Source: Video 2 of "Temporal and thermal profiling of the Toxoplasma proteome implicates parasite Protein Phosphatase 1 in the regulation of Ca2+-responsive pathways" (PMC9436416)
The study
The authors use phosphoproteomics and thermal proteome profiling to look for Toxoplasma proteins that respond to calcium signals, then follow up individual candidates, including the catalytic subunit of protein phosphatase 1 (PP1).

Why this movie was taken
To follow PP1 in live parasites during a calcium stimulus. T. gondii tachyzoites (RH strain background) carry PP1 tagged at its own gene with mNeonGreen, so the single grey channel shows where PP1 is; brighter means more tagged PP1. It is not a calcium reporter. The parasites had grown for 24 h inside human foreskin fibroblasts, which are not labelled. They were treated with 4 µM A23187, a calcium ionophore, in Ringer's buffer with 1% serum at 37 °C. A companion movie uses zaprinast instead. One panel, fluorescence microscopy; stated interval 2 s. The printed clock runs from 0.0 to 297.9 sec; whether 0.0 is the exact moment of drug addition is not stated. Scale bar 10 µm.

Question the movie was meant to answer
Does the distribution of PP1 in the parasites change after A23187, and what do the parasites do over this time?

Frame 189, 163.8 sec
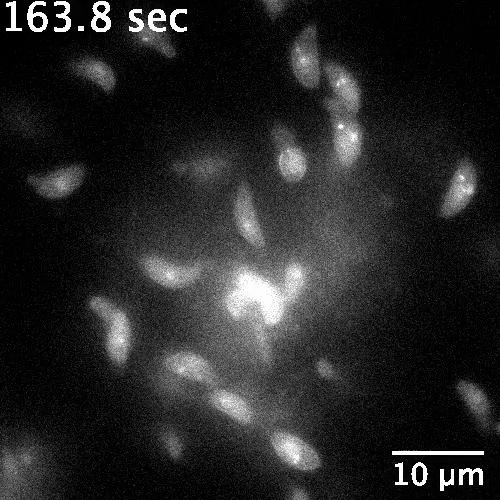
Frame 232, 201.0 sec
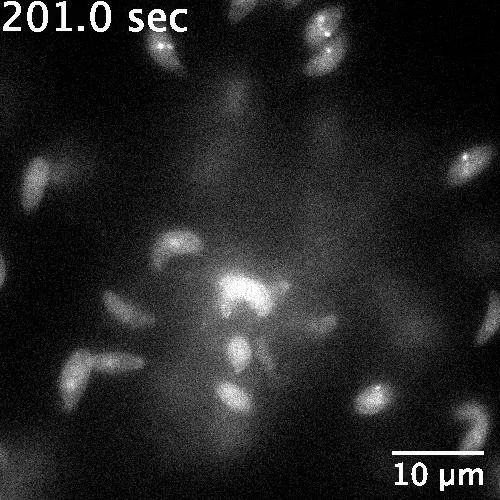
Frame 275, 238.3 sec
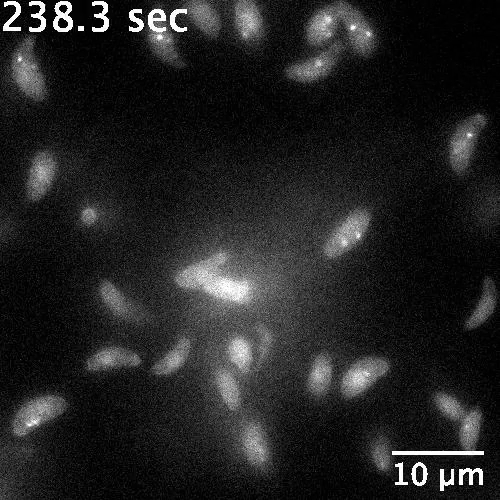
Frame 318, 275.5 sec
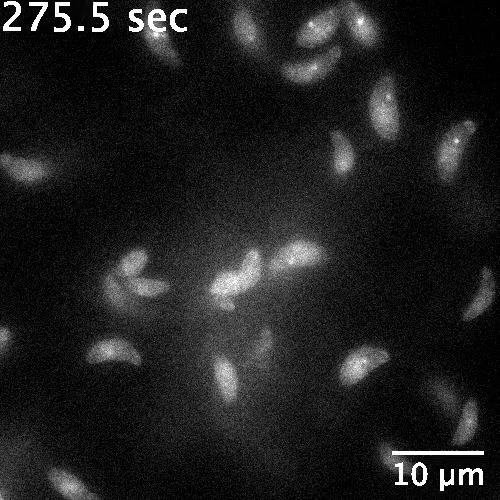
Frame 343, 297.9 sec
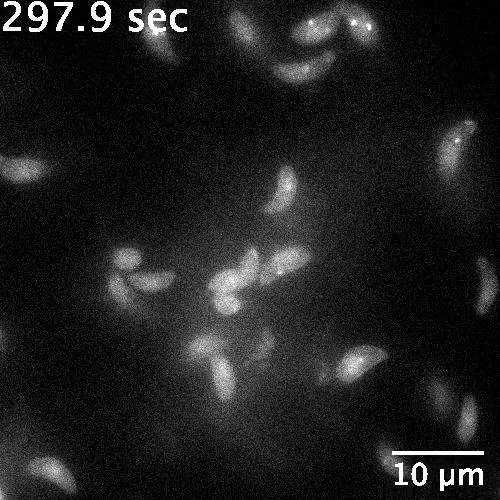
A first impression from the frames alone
One almost stationary parasite seems to gain a visible PP1-edged narrow end late in the stimulus. Frames: what looks like the same foci-bearing parasite stays near this spot from about 152 s to the end. At 160-201 s it is a spindle with bright foci and no distinct end structure. From about 220-234 s one end looks paler and narrower, and from about 253 s that end is a small knob with a brighter edge than the neck behind it. It is the nearest thing in this movie to a before-and-after series of one tip. Inference: PP1 may slowly accumulate at the apical cap or pellicle, or the tip may extend or bend (conoid extrusion) and so become visible. Rolling into focus is the main rival.

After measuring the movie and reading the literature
A tip rim appears: probably view, not proven
One Toxoplasma cell (1 of 1 followed for this) does come to show a pale neck and a PP1-bright rim at its tip about 210 seconds into the ionophore movie, but it rolls, lies flatter and comes into focus at the same moment and none of 7 other cells tracked automatically shows so strong a tip, so a change of view is more likely than PP1 building up, although roll and focus together do not fully account for it.

The first reader picked one parasite near the right edge of the ionophore movie and asked whether its tip gains PP1. The description is right for that one cell. It can be followed from frame 163 to 343, and from about frame 245 it shows a pale zone and a tip with a brighter edge. The tip-to-neck ratio goes from 0.79 to 1.22.

The cause is not settled. The tests that would decide it, free mNeonGreen, a cap marker and z-stacks, are not in these movies. The one that could be run came out mixed. The cell's foci take the same positions in early and late pictures, so the same face can be compared about one turn apart. In one face, tip over neck is 0.76 early and 0.76 late once focus is matched. In the other it is 0.68 early and still 0.87 to 1.05 late after the same correction. Roll and even defocus therefore do not explain everything; a tilted tip, or a real change, must make up the rest.

I still favour a change of view, at about 60%. The change is a step within about five pictures, while the foci swing from side to side, the outline lengthens as the cell dims, and the brightest focus narrows. At the step the neck dims and the tip does not brighten; the tip is no brighter at the end than just after egress and holds nearly the same share of the cell's signal. Against this, the tip gains relative to the body, and after the pose has settled it rises by about 20% with neck and body steady. Slow tilting could do this, since the rear softens, but that is inference. So is calling the end apical.

Other cells do not show a shared slow rise. None of 7 other automatic tracks in this movie, and none of 8 in the zaprinast movie, has a median ratio above 1.15; two of the 7 rise with time but stay below 1. A second foci-bearing cell shows a similar tip as it straightens. That the zaprinast movie also gave 0 of 8 means that the measure says little about the paper's claim for that drug.

The paper reports cap and pellicle PP1 after zaprinast, not the same pattern after ionophore, and peripheral PP1 in some parasites. Its figure stops at 2:15 for A23187. Apical PP1 is known in Plasmodium ookinetes, and egress-linked relocation of other Toxoplasma proteins is known. What remains is a single cell with a visible PP1 tip rim, worth a z-stack test and no wider claim.

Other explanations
1. Real redistribution of PP1 to the tip rim in this cell: ~25%. For: the unclosed pose B gap; tip/body up; late ~20% rise with flat neck and body. Against: stepwise; absolute tip no higher than just after egress; nearly flat share of signal; no difference in pose A after blur matching. In other cells a rise is inconsistent: 2 of 7 automatic tracks rise (rho 0.90 with n=5, 0.64 with n=7, both staying below 1) and the longest (n=21) falls, -0.34; by hand-seeded tracks 1 of 3 rises (tip rho 0.53; others -0.11, -0.45).
2. Neck becoming paler (PP1 leaving it, or an organelle filling it): ~7%. For: neck/body 0.84 to 0.69-0.65 at matched roll. Against: body also dims.
3. Tip extension or conoid extrusion: ~5%. For: apparent length. Against: knob ~1.5 µm wide, larger than a conoid (established knowledge); length at matched roll hardly changes (64-66 to 65-67 px).
4. Stalled invasion: ~3%. Against: no constriction.
5. Different cell, noise or compression: excluded.

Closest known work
Nearest: PMC9436416 (opened, source), same tagged line; cap and pellicle PP1 after zaprinast and peripheral PP1 in some parasites; differs in saying ionophore does not do the same. Left as new: one ionophore-treated free parasite with a resolved PP1 tip rim, cause unproven. PMC8213788 (opened, passages): PP1-GFP strong at the apical end during Plasmodium berghei ookinete development; other organism, hours. PMC2563030 (opened, first part): glycolytic enzymes move to the Toxoplasma pellicle at egress; other proteins. PMC3164638 (opened, passages): AKMT leaves the apical complex after A23187, the opposite direction. PMC2936552 (abstract in search only): ISP1 marks the apical cap. PMC12671742 (abstract in search only): calcium-driven conoid extrusion. No paper found in these searches reporting PP1 at the tip of ionophore-treated free tachyzoites.

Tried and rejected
Ratio-only reading: rejected, since the neck and not the tip changed at the step. Uniform defocus as the only cause: rejected. Roll plus uniform defocus as a full account: rejected by pose B, accepted for pose A. Population test: the target's late ratio (1.04, n=20) is above its early one (0.75, n=9), so the measure sees the case; in other Video 2 cells the pooled median goes 0.81 (n=27), 0.91 (n=43), 0.88 (n=37) over three time windows, and the fraction above 1.15 goes 0, 0.09, 0.05. These are measurements, not independent cells, and sharpness also rises (0.128, 0.147, 0.152). In Video 1 the medians are 0.88, 0.86, 0.90. One of the 8 automatic Video 2 tracks is the target at frames 176-193 and is not counted. Top-edge foci-bearing cells that seem to show knobs by eye are mostly not in the automatic tracks; one measured by hand-seeded track reached ~1.2-1.3 late as it straightened, but early values were spoiled by a touching neighbour. Frames 296-309 were left out of checks because of a neighbour.

